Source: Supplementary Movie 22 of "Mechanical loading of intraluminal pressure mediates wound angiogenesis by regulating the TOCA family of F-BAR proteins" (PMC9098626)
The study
The authors cut blood vessels in living zebrafish, film the repair, and test how mechanical forces from blood flow affect the behaviour of endothelial cells, alongside a microfluidic model using human endothelial cells.

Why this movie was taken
It looks at the actin cytoskeleton in endothelial cells of a cut vessel. A single arterial intersegmental vessel in the trunk of an anaesthetised Tg(fli1a:lifeact-mCherry);(fli1a:Myr-EGFP) larva, about 3 days old, was cut in its middle by laser ablation. Lifeact-mCherry marks F-actin in endothelial cells; Myr-EGFP marks their membranes. The movie is one greyscale panel with no channel label; from the matching figure it is most likely Lifeact-mCherry. Frames are confocal z-projections, lateral view, anterior to the left. Flow in this vessel type comes from the dorsal aorta, so the lower stump should be the upstream one and the upper stump the downstream one (inferred, not labelled). Images were taken every 50 min; the printed clock runs from 0 to about 7 h 30 min. Scale bar probably 10 µm, as in the matching figure.

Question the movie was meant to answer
How is F-actin distributed in the upstream and downstream parts of a cut vessel over time after injury?

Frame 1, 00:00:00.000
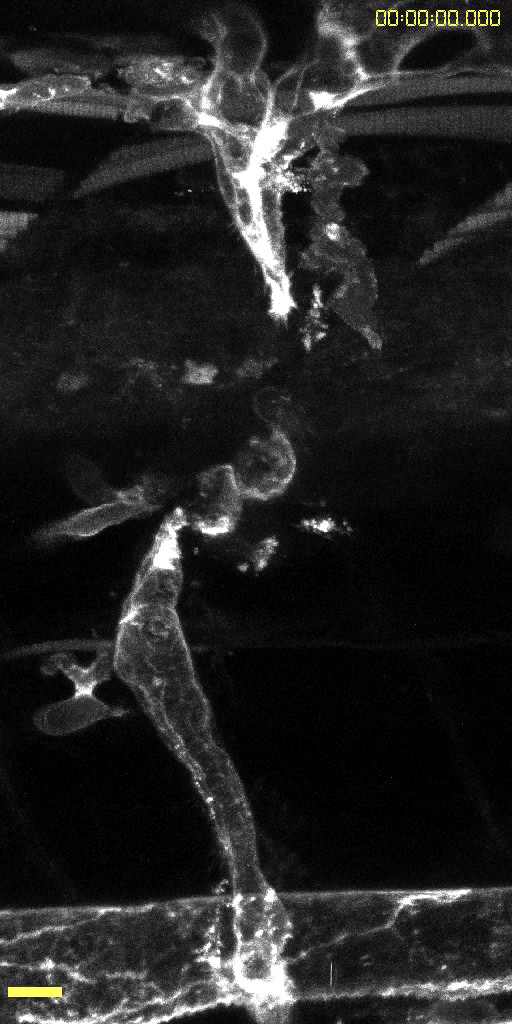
An arterial intersegmental vessel is a tube of endothelial cells that carries blood from the dorsal aorta, the broad vessel crossing the bottom, up between the muscle blocks to the dorsal longitudinal vessel near the top. Endothelial F-actin normally supports the cell cortex and junctions, and during repair it can also drive protrusion. Cutting the tube creates two mechanically different ends: the upstream stump should still face aortic pressure as a blind-ended branch, whereas the downstream stump has lost its direct supply. The movie asks whether actin is organised differently in the two as they try to rejoin.

Here the vessel is already severed, with roughly 40 µm between the stumps if the bar is 10 µm. The upstream stump remains a wide tube, outlined by thin cortical signal that becomes intense only at its tapered tip, which probably marks a contracted, sealed end. Its swollen upper part fits pressure loading, though flow itself is not visible. The downstream stump is narrower and tapers to its cut end, with strong signal along much of its length, suggesting dense actin or a collapsed lumen with walls stacked in projection. The rounded bodies and fragments in the gap are probably remnants of ablated endothelial cells. Neither stump bridges the wound yet.

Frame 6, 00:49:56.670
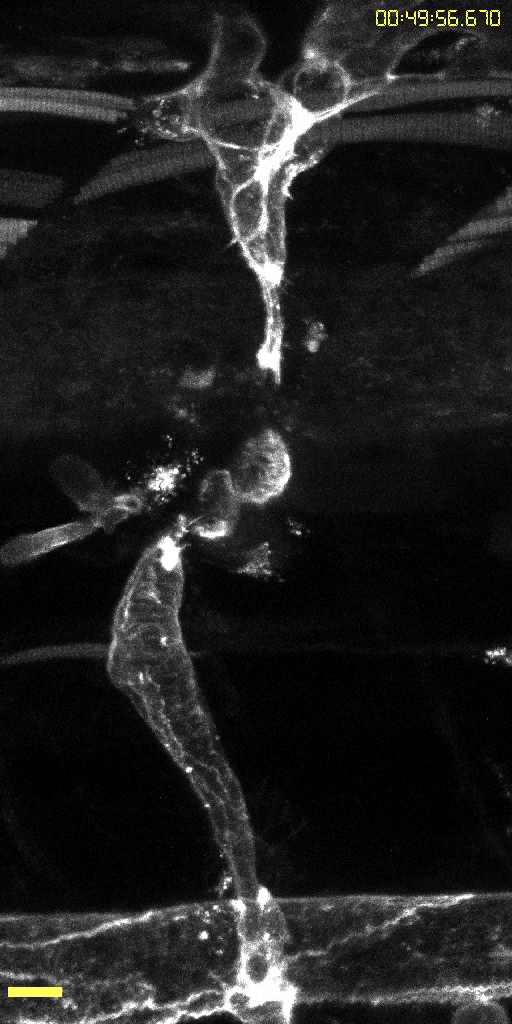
The two stumps now behave differently: the downstream end is migrating into the wound, while the upstream end stays put and swells. Downstream endothelial cells have sent out a slender process that carries the tip about 11 µm toward the aorta in 50 min. F-actin is concentrated at its leading end, with a few fine spikes, as expected if polymerisation is driving protrusion. Behind it, bright borders now outline separate cell areas where signal had been dense, probably because junctional and cortical actin is reorganising as the cells spread and elongate.

The upstream stump keeps its compact actin cap but has not advanced. Its wall has widened just behind the cap, by roughly 1-2 µm, where faint transverse bands now cross it. These could be circumferential actin bundles resisting distension, which would fit aortic pressure loading a blind end, though wall folds could look similar. The rounded remnants still lie in the gap, while the flat sheet beside the downstream stump has gone, by clearance or movement.

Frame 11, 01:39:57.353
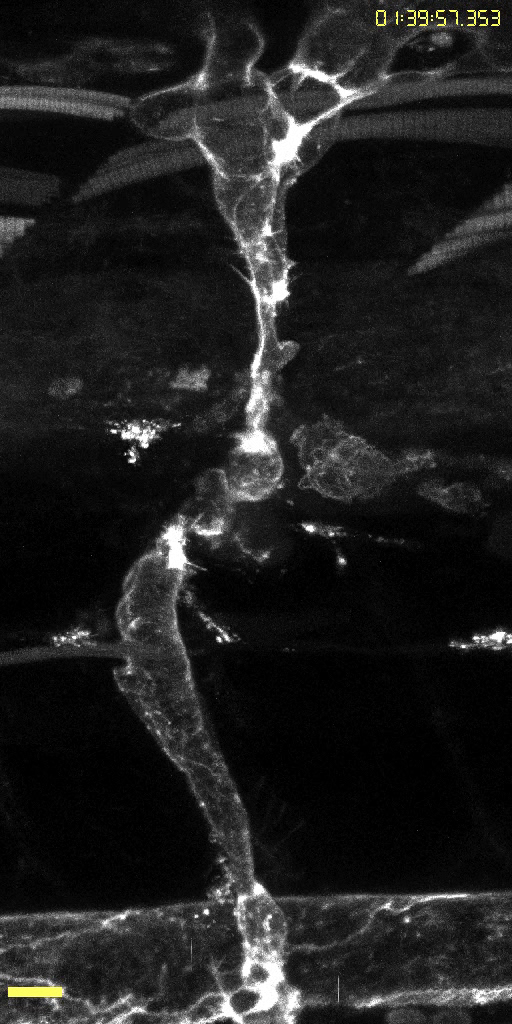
The downstream endothelial cells are still doing nearly all the work of closing the gap. Their tip has advanced another 12-13 µm at a similar pace, leaving roughly 20 µm between the stumps. Along the stretched process, F-actin now forms a long strand on one side, probably a tensed bundle or junction, while a blunt side lobe and fine spikes show that protrusion is not confined to the front.

The tip meets the nearest rounded body, with dense F-actin where they overlap. This could be adhesion or early engulfment, though projection cannot prove contact. Since this body keeps an actin cortex, it may be a damaged endothelial cell rather than inert debris.

The upstream stump keeps its actin cap, now with short spikes, but has not advanced. Its transverse bands have largely faded as the wall rounded out behind the cap, so they were transient bundles or folds. Further back, the smooth bulge on its anterior side has folded into a sharp notch, so the stump is no longer uniformly distended; the wall may have slackened there or be held locally. A mesh-textured cell, possibly a macrophage, has appeared beside the gap.

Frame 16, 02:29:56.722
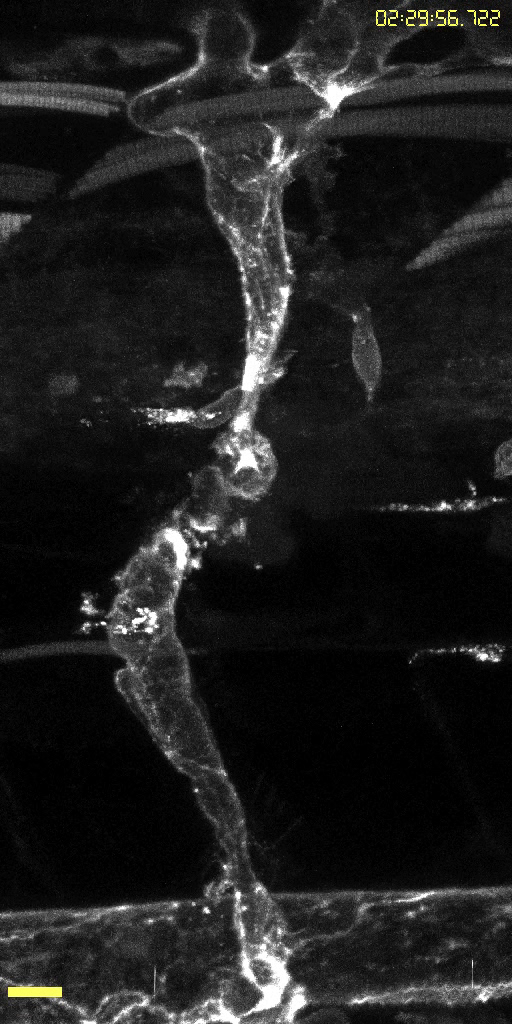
The downstream endothelial cells have slowed at the front and are now mostly building up the tissue behind it. Their leading actin has moved only about 3 µm, leaving roughly 17 µm between the stumps. Its flat cap has become a star-shaped focus with arms curving over the rounded body, and the body's upper part has turned patchy. The cells are probably gripping, spreading over or engulfing it, so it may be an obstacle or a foothold. Behind them, the thin process has thickened and its single strand has given way to several lengthwise filaments and dense patches, as if more cell material were moving in.

The upstream stump still has not advanced. Its end is broader and domed, and the compact cap has become a curved band along one side, probably cortical actin redistributing as pressure stretches the tip. The granular clumps over it are probably pigment granules, not endothelial actin.

The mesh-textured cell has left the gap and smooth elongated cells appear nearby, consistent with motile leukocytes.

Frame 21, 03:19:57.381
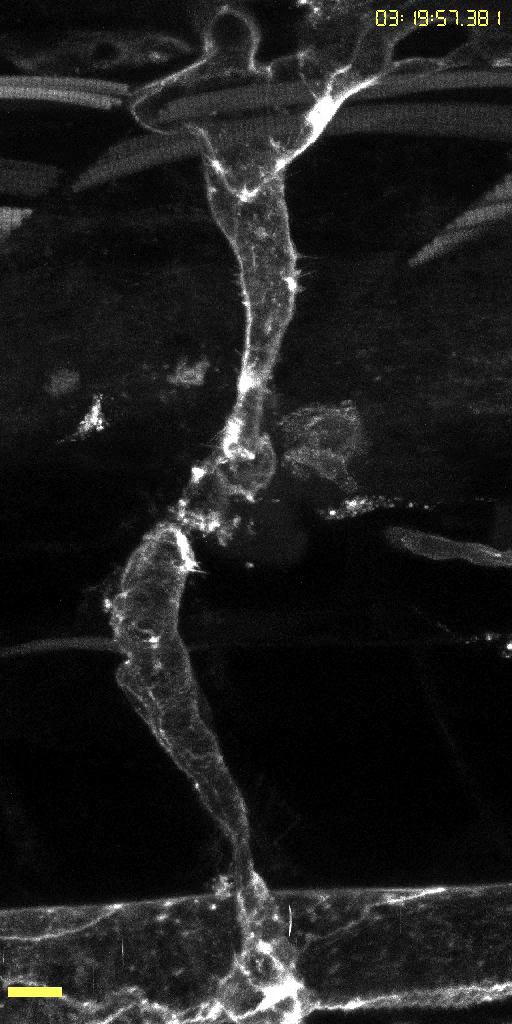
The downstream endothelial cells seem to have changed route: instead of pushing over the rounded body, they are now extending around its anterior side. Their star-shaped actin focus has become a dense band on that flank with fine filopodia-like spikes, and a chain of actin-rich spots now runs beside the remnants almost to the upstream tip. This may be a thin new protrusion, but remnants already lay there, so contact is not established. The body has lost its patchy overlay yet keeps its rim, which weakens the engulfment idea.

The process behind has widened near the front, and its lengthwise filaments have faded, consistent with cells spreading. Near the dorsal vessel, a distinct V-shaped actin border now crosses the stump, probably a remodelled junction; a fainter, flatter line lay a little higher at 1 h 40 min and may be the same border.

The upstream stump has barely moved, but its neck at the aorta has pinched to about 3 µm, from about 7 µm at the start. If that narrows the lumen, aortic pressure may no longer reach the stump fully, even before the ends meet. Its side band persists and has put out short spikes, so it can form protrusions without migrating. A broad mesh-textured cell, probably a macrophage, now lies beside the body.

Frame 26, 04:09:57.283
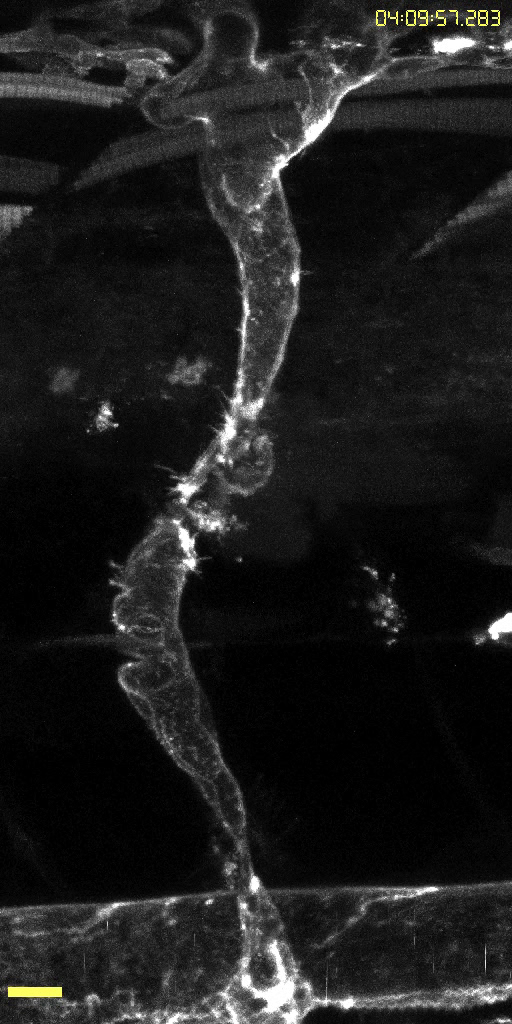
The downstream endothelial cells have committed to the route around the anterior side of the rounded body and have nearly crossed the wound. The dense F-actin on that flank has become a continuous, tapering process bristling with filopodia-like spikes, its front about 11 µm further on. This supports reading the earlier chain of spots as, at least in part, a new protrusion. Only a few micrometres separate it from the upstream tip; the signals almost meet, but actin alone cannot show a junction or open lumen. The body is left beside the path, its interior patchy again, so that texture says little about engulfment. Behind the front, two bright walls flank a wider, darker core, probably a re-expanding lumen. Near the dorsal vessel, the V-shaped border has rounded into a U and moved about 3 µm toward the wound.

The upstream tip still has not advanced, although short spikes now line its anterior wall. Further back, the notch in that wall persists and looks deeper, with curved actin borders beside it, and the neck at the aorta remains only 2-3 µm wide. The wall is possibly buckling as internal pressure falls or cell junctions remodel. The macrophage-like cell has left.

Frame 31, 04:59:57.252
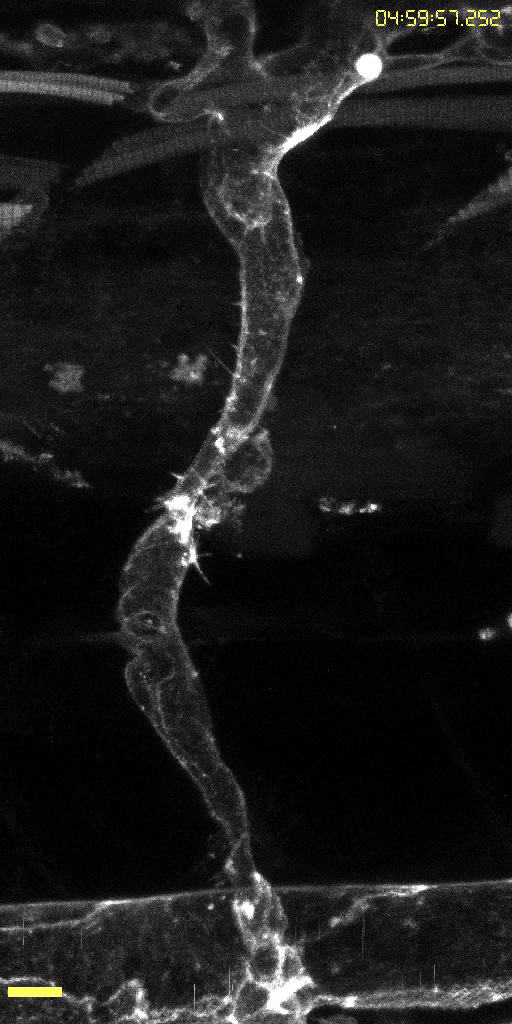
The two stumps now appear joined, and the downstream endothelial cells have made most of the connection. Their leading actin crossed the last 2-3 µm and merged with the actin on the upstream tip into one dense patch. This is probably a new adhesion site. In other vessel fusions, actin gathers where endothelial cells build a shared junction, but without a junction marker this stays an inference.

Behind the contact, the former thin process has roughly doubled in width to about 6 µm. Two cortical walls now flank a darker core, so the downstream cells are probably spreading and opening a lumen toward the join. Dense actin across that segment means continuity is unproven.

The upstream stump has moved only about 1 µm. It has lost the spikes on its anterior wall and its notch is shallower, while a filopodium about 6 µm long extends from its posterior side. Its base at the aorta now shows several ring-like actin borders, perhaps rearranging cell contacts.

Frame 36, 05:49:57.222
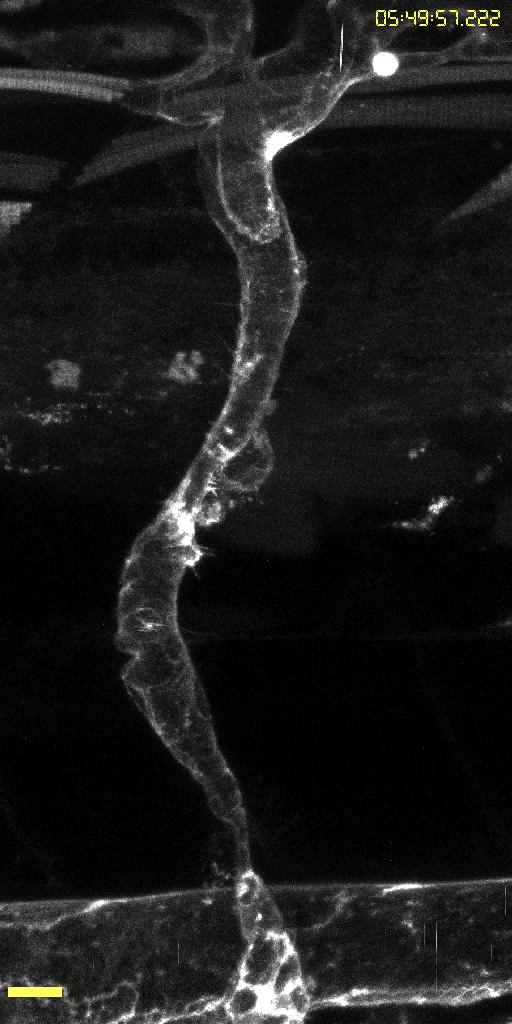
The rejoined vessel is now consolidating, and its endothelial cells are reshaping the connection rather than migrating. The actin-rich patch stays where the stumps met, which favours a stable attachment over a passing touch. Beside it, the long posterior filopodium has shortened into a spiky knob, and spikes along the downstream wall are sparser, so protrusion around the join is reduced for now. Dense actin still fills the join, so an open lumen through it remains unproven.

Near the dorsal vessel, the U-shaped border has become smoother and longer-sided, reaching about 3 µm further toward the wound. This is probably a junction being drawn out as cells rearrange or shift down the vessel. Actin has also compacted where the vessel meets the dorsal vessel's posterior branch, perhaps a contractile or junctional focus.

The upstream stump keeps its notch, and faint transverse bands line its anterior wall again. Its neck at the aorta is still only 2-3 µm wide, as it has been since about 3 h 20 min, above sharper ring-like borders. If that narrows the lumen, aortic pressure has probably been reaching the stump only partly, both before and after the ends met.

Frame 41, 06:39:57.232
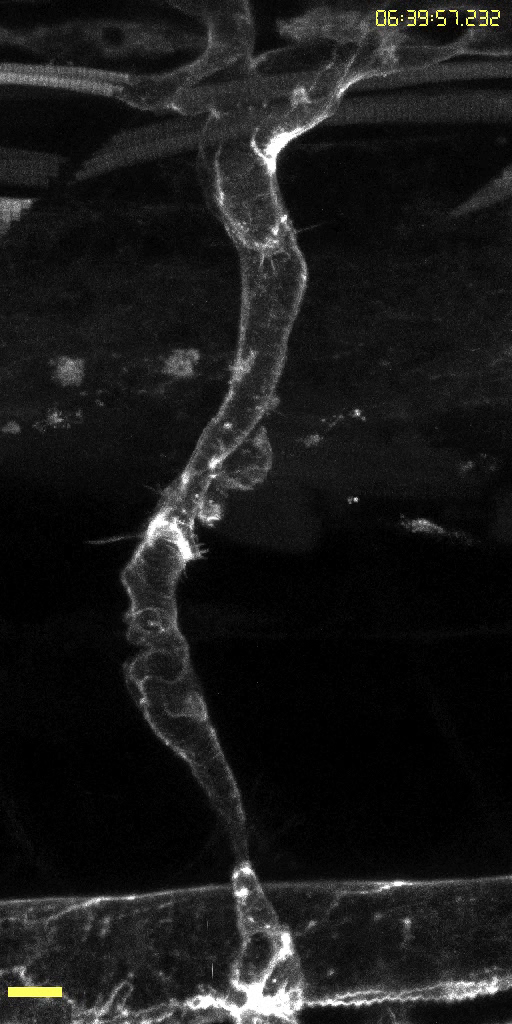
The endothelial cells are still remodelling the join, which is not yet an evident open tube. The dense actin patch has reorganised into a thick arch over the domed upstream end, probably a junctional or contractile band where the two sides meet. The downstream segment has lost most of the dense actin crossing it beside the rounded body, and its two walls now flank a darker core almost to the arch. Two lumens may therefore be approaching each other with cells still between them. A new filopodium about 10 µm long reaches anteriorly from the arch, so protrusion has resumed even though the ends have met.

Near the dorsal vessel, the U-shaped border has moved another 2 µm toward the wound and now carries fine spikes. This favours a cell edge actively crawling over its neighbours, feeding cells into the repair; in other zebrafish vessels, actin-rich lamellipodia at junctions point in the direction of cell movement (PMC6119192).

The upstream wall is more kinked and folded and its neck stays narrow, consistent with low internal pressure, though local contraction could do the same. Actin borders at its aortic base have rearranged into fewer rings.

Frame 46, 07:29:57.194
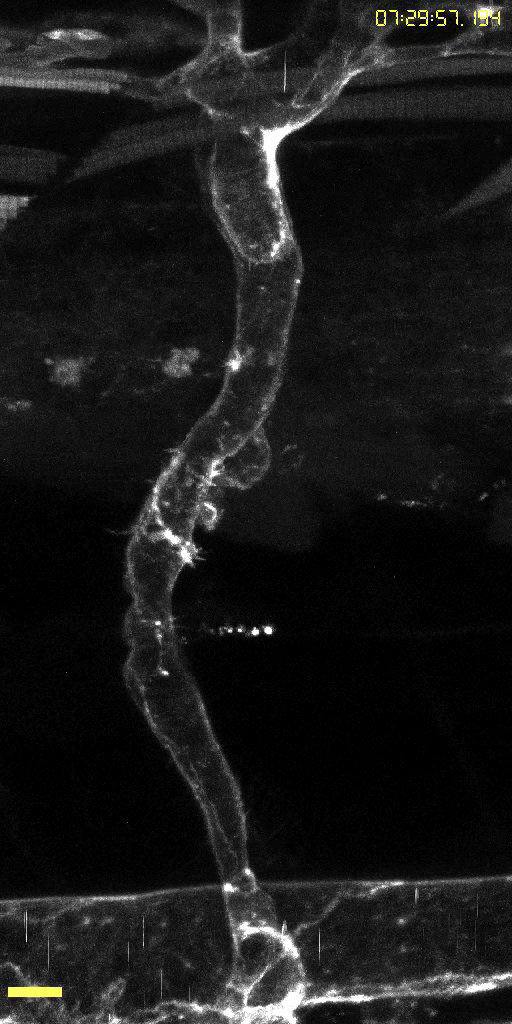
The repaired vessel now looks like one continuous tube, and its endothelial cells have probably opened, or nearly opened, a lumen through the join. The thick actin arch has thinned and flattened into a narrow oblique band with a spiky posterior end, and this band continues as a bright line up the anterior side of the downstream segment. It may be part of a junctional ring: in developing zebrafish vessels, a junctional patch opens into a ring around the forming lumen (PMC8380458). Just downstream, the walls have spread from about 7 to 10 µm apart around a darker core. The band still crosses the vessel in projection, so a remaining partition cannot be excluded.

The upstream segment has re-expanded only in its aortic half, where the neck has returned close to its starting width of about 7 µm and the deep folds have smoothed out. Its wounded half has instead slimmed from about 9-10 to 8 µm and still has a scalloped wall. Returning pressure or flow could refill the neck while the former blind end is unloaded through the join, but relaxed contraction could also reopen the neck; blood itself is not visible.

The long anterior filopodium has largely retracted. Near the dorsal vessel, the U-shaped border has advanced another 2-3 µm but lost most of its spikes. Overall, protrusive actin drove closure mainly from the downstream side, while the upstream end barely migrated.

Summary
An intersegmental artery carries aortic blood dorsally through a tube of endothelial cells. Their F-actin supports the cortex and junctions and can drive protrusion. At 0 h the cut had left stumps about 40 µm apart. By 1 h 40 min, downstream cells had halved that gap with a slender, actin-rich process, while the upstream stump kept an actin cap and swelled behind it without advancing. The downstream front slowed at a rounded remnant around 2 h 30 min, then passed along its anterior side, nearly reaching the upstream tip at 4 h 10 min. The stumps appeared joined at 5 h, in a dense actin patch that was probably a new adhesion. From 5 h 50 min to 7 h 30 min this patch became an arch and then a narrow band as the walls beside it spread apart, probably as a lumen opened. The upstream wall was notched from 1 h 40 min and its neck was narrow from about 3 h 20 min, both before the ends met; by the end the aortic half had re-expanded while the wounded half had slimmed. Flow and pressure were never visible, so their part is inferred.

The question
The movie answers this partly. Downstream cells concentrated F-actin at an advancing front with filopodia-like spikes, and along lengthwise strands behind it (50 min to 4 h 10 min). As the segment widened, its actin became mainly cortical. Upstream cells kept a thin cortical outline, a compact tip cap that later became a side band, and sometimes transverse bands (50 min, 5 h 50 min). They also made spikes (1 h 40 min, 3 h 20 min to 4 h 10 min), so they had protrusive actin but barely migrated. After 5 h, actin gathered at the join, then thinned. This is one vessel, projected and sampled every 50 min, with the channel inferred, and it cannot show that pressure caused the difference. The pinched neck also means that pressure on the upstream stump may not have been constant.

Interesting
First, the upstream neck narrowed from about 7 µm to about 3 µm by 3 h 20 min, stayed at 2-3 µm until 6 h 40 min, then returned close to its starting width by 7 h 30 min, while actin rings at its aortic base rearranged. The pinch therefore came before the ends joined and reopened as the join thinned. Endothelial cells might be throttling inflow during repair, or the neck may simply have collapsed as pressure fell. The narrowing is clear; its cause is not. Blood tracers with myosin inhibition or altered heart rate would help.

Second, an actin border near the dorsal vessel turned from V to U (3 h 20 min to 4 h 10 min) and moved steadily toward the wound until the end, about 15 µm in all. A cell may be crawling along the vessel to supply material; I am moderately confident. Single-cell photoconversion and a VE-cadherin reporter would distinguish this from a stretched junction.

Third, the rounded remnant kept an actin rim to the end and the new vessel passed beside it. It may be a surviving cell that was an obstacle or a foothold; I am unsure which. A death reporter, or ablating it early, would test this.

